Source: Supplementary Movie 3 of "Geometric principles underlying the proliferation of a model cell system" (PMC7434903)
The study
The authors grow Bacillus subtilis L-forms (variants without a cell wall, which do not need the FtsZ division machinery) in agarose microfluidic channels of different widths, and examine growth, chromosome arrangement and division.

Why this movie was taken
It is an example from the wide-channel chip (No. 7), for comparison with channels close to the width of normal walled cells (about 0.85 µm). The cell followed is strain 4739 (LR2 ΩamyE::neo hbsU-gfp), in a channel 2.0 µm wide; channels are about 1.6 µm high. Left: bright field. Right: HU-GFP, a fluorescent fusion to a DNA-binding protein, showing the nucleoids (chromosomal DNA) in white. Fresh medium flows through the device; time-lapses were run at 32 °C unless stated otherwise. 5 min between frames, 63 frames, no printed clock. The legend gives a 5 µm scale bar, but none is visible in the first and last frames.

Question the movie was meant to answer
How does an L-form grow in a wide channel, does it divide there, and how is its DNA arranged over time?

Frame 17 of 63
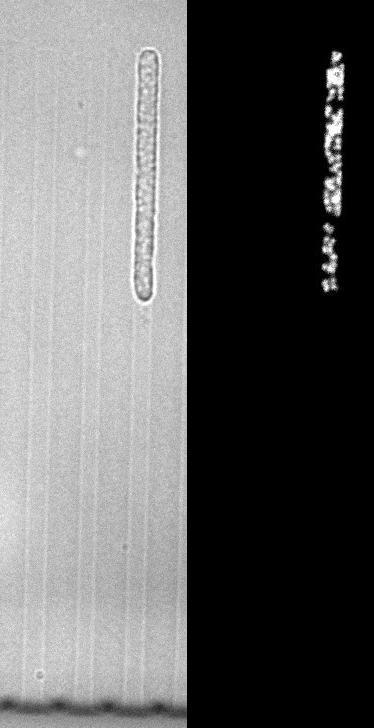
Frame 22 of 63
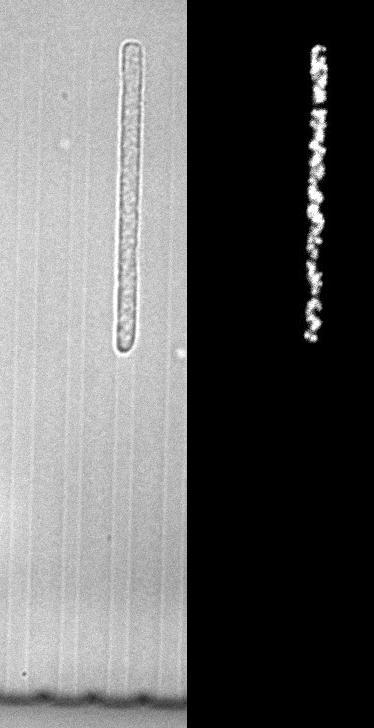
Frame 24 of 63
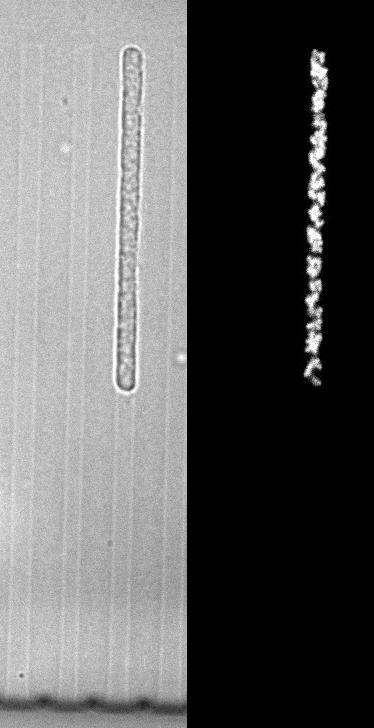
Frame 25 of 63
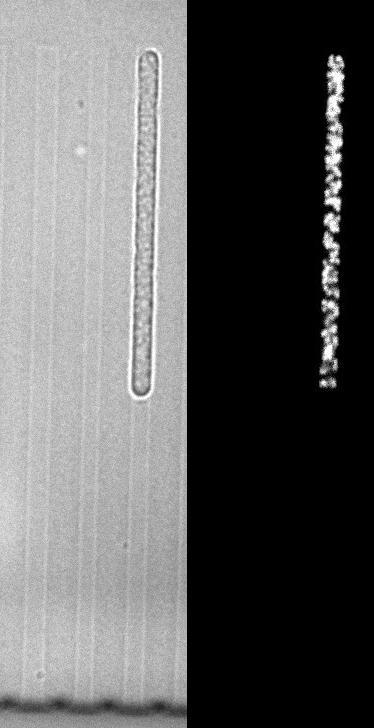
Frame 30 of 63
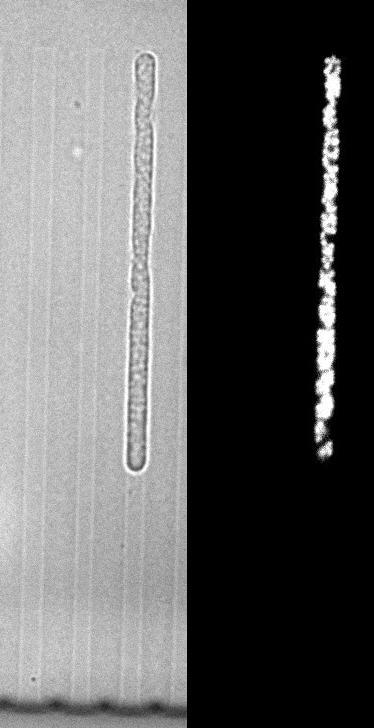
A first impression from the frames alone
Two divisions about two hours apart appear to reuse nearly the same place in the channel. Seen: measured by eye from the closed end, the outer of the two mid-cell necks (frames 33-37) and the last waist (frames 59-62) lie at almost the same distance. Shallow notches were already visible near there in about frames 20 and 27-29. The last waist starts farther out (frame 55), moves inward, then settles there while the cell slides past, and the break at frame 63 falls there. The notes treated these as separate constrictions. Inference: a subtle feature of the agarose (narrowing, roughness, residue from the first break) may choose or capture the site, so division position would be partly a property of the channel rather than of the cell. The positions are rough readings and two events could coincide by chance.

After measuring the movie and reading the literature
Wall-less bacteria pinch at fixed channel spots
In the wide agarose channels examined, pinches in wall-less bacteria often stay put in the channel while the growing cell moves past, and in two of three channels a later pinch formed where an earlier one had been; the cause, perhaps wall flaws or leftover debris, was not tested.

A cell without a wall need not use a division machine, so its surroundings might decide where it splits. The first reader proposed that two divisions here used one place in the channel.

The strict form fails. None of the three breaks in this movie can be shown to repeat another's site: the first division was tightest at the inner neck (103-111 px), and its gap spans both mid-cell necks. What holds is narrower. One shallow neck sat at 141-146 px in frames 30-38, and one later waist parked at 141-143 px in frames 58-62 and broke there. Chance would give this 4-12% of the time, and the pair was chosen after viewing. The dents are on opposite walls, and the empty channel shows no narrowing there at 1 px precision.

The better-supported point is that strong necks hardly move. Four of four long-lived necks lag uniform stretching: 0.68, 0.26, -0.18 and -0.10 px per frame against 7.3, 8.6, 2.4 and 8.6 expected. While the last waist stayed still, the cell's inner end moved about 30 px and its tip about 65 px. Not every constriction is fixed: several shallow minima drift, and the last waist itself came from 171 px before stopping.

Two of the three other channels opened show standing necks. In Movie 7 constrictions form at 191, 190-196 and 195-200 px in succession, with breaks after the first two. In Movie 8 a notch sits beside a lodged particle for 11 of 11 frames while the tip grows on. But that notch did not divide, and the two that did had no particle I could see. Movie 5 gave no evidence.

Cause is untested. Debris from the first break was pushed towards the side where the last waist began, by eye, favouring debris. A faint, intermittent left notch at 142 px came before any break, favouring a wall flaw. Friction and nucleoid gaps were not tested. Reloading one channel with many cells, or printed ridges, would decide.

The authors already suspected casting irregularities or debris/membrane fibres of making division stochastic, and describe persistent constrictions and chromosomes passing through invaginations. Suppl. Fig 3a marks constrictions in this cell without noting position; Figs 2-4 give no channel coordinates. What is left as new is the measurement, and a later pinch at an old site in two channels.

Verdict: a modest, measured case of something the authors suspected, useful mainly as a caution when reading division positions in these channels.

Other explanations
1. Coincidence for the Movie 3 pair. For: opposite walls, one pair, chosen after viewing; chance 0.04-0.12 depending on tolerance. Against: the waist parks there 5 of 5 frames; Movie 7 has a 10 px band (chance of one later site within 5-8 px 0.06-0.10, a check, not independent of selection). About 0.3.
2. Debris or membrane film left by the first break, not an original flaw. For: debris pushed to the side where the waist starts (by eye); Movie 8 particle notch, 11 of 11 frames. Against: left notch at 142 before any break (f19-20, f27-29); the original speck moved away; Movie 8 particle notch did not divide. About 0.35.
3. Position set by the cell itself (mid-cell, nucleoid gaps). Against as sole cause: distance from inner pole falls from about 108 to 77 px over f58-62 while channel position is constant. Nucleoid gaps at the necks were not measured, so they may decide when or which neck closes. About 0.15.
4. Friction or slow local growth near the wall without any special feature: would also make necks lag uniform flow. Not tested; it does not explain the return to 142. About 0.15.
5. Registration or splice artefact. Dust and gutter agree to about 1 px; no duplicated frames. Under 0.03. Rivals 2-4 can combine, so figures do not sum to 1.

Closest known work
Nearest opened: PMC7434903, the source. Same: irregularities and debris named as a source of stochastic division, persistent constrictions, chromosomes passing through invaginations. Left as new: measured neck positions in channel coordinates, their lag behind cell growth, and a later constriction at an old site in Movies 3 and 7. PMC4244569 (opened, keyword passages only): L-form proliferation and altered membrane synthesis; nothing on fixed external sites in those passages. PMC4510147 (opened, keyword passages only): proliferation by surface-to-volume excess; no channel site. PMC8755537 (search abstract only, not opened): rock-pore conditions drive coacervate protocell fission. PMC5679753 (search abstract only, not opened): mechanical stimulation induces mitochondrial fission.

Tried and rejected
Empty-channel width: no narrowing at the site in f1-12; f41-46 too debris-filled to trust. Movie 5 DNA-width profiles f23-26 vs 41-44: r = 0.59, 20% of shifts do as well. All-minima tracking: several shallow minima drift with or ahead of flow or inward, so 'all necks are fixed' is rejected. Opposite-wall indentation rejects a simple single bump. Lateral registration failed at f22, f25 and f41 and was repaired from dust (f22, f25) or unchanged dust position (f41). Automatic neck and tip lists beyond the cells in Movies 7 and 8 are channel noise and were ignored; tips there were read by eye. Movie 7 was registered on the gutter to whole pixels, its closed pole reading 35-40 px in later frames, so its band is uncertain by a few px. Literature: eight searches, no report of re-used sites; weak evidence of absence.

